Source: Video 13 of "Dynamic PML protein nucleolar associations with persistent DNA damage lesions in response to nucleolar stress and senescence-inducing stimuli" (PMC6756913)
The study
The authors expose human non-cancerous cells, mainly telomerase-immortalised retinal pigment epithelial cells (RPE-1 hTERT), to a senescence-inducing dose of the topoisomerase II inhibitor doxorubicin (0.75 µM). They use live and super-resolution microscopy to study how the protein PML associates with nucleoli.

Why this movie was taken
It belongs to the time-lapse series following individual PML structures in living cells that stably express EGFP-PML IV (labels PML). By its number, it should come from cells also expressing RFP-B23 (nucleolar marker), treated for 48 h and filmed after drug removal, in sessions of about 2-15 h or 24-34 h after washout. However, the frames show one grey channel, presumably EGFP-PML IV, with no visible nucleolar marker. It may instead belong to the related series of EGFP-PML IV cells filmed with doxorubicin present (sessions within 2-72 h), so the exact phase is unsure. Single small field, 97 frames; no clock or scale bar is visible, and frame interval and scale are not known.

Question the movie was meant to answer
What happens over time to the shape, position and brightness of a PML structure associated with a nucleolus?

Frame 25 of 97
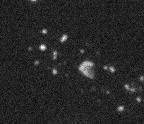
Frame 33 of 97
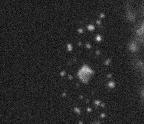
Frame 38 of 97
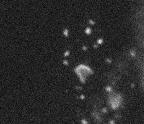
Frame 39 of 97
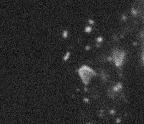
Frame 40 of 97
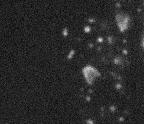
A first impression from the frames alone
One PML cap appears to go from bowl to broad fork to straight-sided, pointed cone without closing. Seen: the cap is a thin crescent through frame 22, a filled compact patch at frames 25-36, a broad notched fork by frames 43-53, then a longer, narrower cone with straight sides and a pointed apex from about frames 72-77. The cone persists to frame 97 through changes in the layout of the surrounding bodies. Known: in these cells PML bowls can protrude into funnels while RNA polymerase I is inhibited. Inference: this is probably a slow bowl-to-funnel change, which would mean the nucleolus has not recovered. Straight sides and a point are not what a liquid layer ruled by surface tension would form, so the PML shell may be gel-like, or pulled or pinned at its apex and rim. Tilt could explain the early filling, but less easily the lasting taper.

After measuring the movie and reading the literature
PML cap lengthens into a pointed funnel
In the one drug-stressed nucleus filmed, a thin bowl of PML protein becomes a longer, straight-sided funnel over about eight hours, which is the cap-to-fork change the authors show in Figure 4C, apparently with this same cell.

Under doxorubicin, PML gathers on nucleoli whose RNA polymerase I is shut down. The first reader saw one PML cap pass from crescent to filled patch, to broad fork, to straight-sided cone, and suggested an unrecovered nucleolus and a gel-like or pulled shell.

Limits first. This is one cap in one cell. There is no z-stack, nucleolar channel, polymerase marker or FRAP, so 3D shape, contact, activity and mechanics cannot be tested here.

The outline sequence is real. The cap is a crescent to frame 22, compact in 25-36, notched by about 37-53 and a longer taper from about 72. From frame 25 its fitted length rises from 19.5 to 25.4 px by 72-79. Its flanks straighten: departure from a line falls from 0.50 in the crescent to about 0.21, while round PNAs in another movie give 0.41-0.50.

Several measurements cut against simple growth. The first crescent is already 23.0 px long with aspect ratio 1.62, so the net gain from the start is about 10%, and the short patch between may well be tilt; a 3D bowl looks filled from some angles. PML signal relative to neighbours rises from 8.1 to about 14 after frame 25, but it was 11.4 at the start. Neighbours were dimmer early and fewer late. The apex-angle measure did not sharpen steadily. Rotation alone still does not explain the straighter flanks lasting about 25 frames, so I hold a real reshaping as likely, not shown.

The identity is close to settled. Figure 4C, 'Cap to fork, duration 8 h, start 36 h after doxo', matches this movie by eye at every fourth frame, including blurred frame 13 and the diamond at frame 33. At the 5 min interval in Figure 4A, 97 frames is 8 h. Drug was present, so lack of recovery is expected.

The paper calls cap-to-fork the most frequent transition, shows pointed, straight-sided funnels by SIM, STED and confocal, links forks to segregated PAF49, and argues that liquid phase separation alone can hardly make such funnels. The 2024 follow-up repeats that bowls protrude into funnels. None of five other movies repeats the full change; two show related open or tapered forms.

What is left as new is a set of curves for one cap. The gel-like or pinned-shell idea stays untested. The observation is confirmed, the reading is partly supported, and the finding belongs to the source paper.

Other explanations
1) Fixed bowl that only turns in depth: about 12% for the whole change; about 70% as cause of the filled, short look in frames 25-36. For: the crescent is elongated before and the cone after, with a short patch between; a rotated 3D cap looks filled. Against: flank straightness 0.50 to 0.21, and higher relative flux at the end (11.4 to about 14).
2) Focus, bleaching, scaling or splice: under 3% for the shape; about 25% as a contributor to the flux rise, since neighbours also changed early.
3) Gel-like shell, or pulling/pinning at apex and rim: untested; about 30% that such mechanics contributes. A thin coat on a deformed nucleolus or chromatin attachment would give the same outline.

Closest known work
PMC6756913 (source, opened): nearest. Same transition, apparently the same cell, same doubt about a liquid-only mechanism. Left as new: only the measured curves for one cap; 'gel-like' is not proposed in the passages read.
PMC11466457 (eLife 2024, opened by passage): restates that bowls can protrude into funnels or become balloons as RNAP I inhibition continues; no material test in the passages found.
PMC8835755, PMC6669919 (abstracts only): PML bodies as droplets or condensates with dynamics that can change; not nucleolar funnels.

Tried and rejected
Apex opening angle: unreliable. First tracker lost the cap after frame 21, the second at frames 22-24; reseeded in a check. My earlier statement that neighbours were level and the cap gained 40-50% depended on starting from frames 25-36; narrowed after a check. Washout and 'failed recovery' reading: dropped after the Fig. 4C match. Computed match to Fig. 4C: not possible.

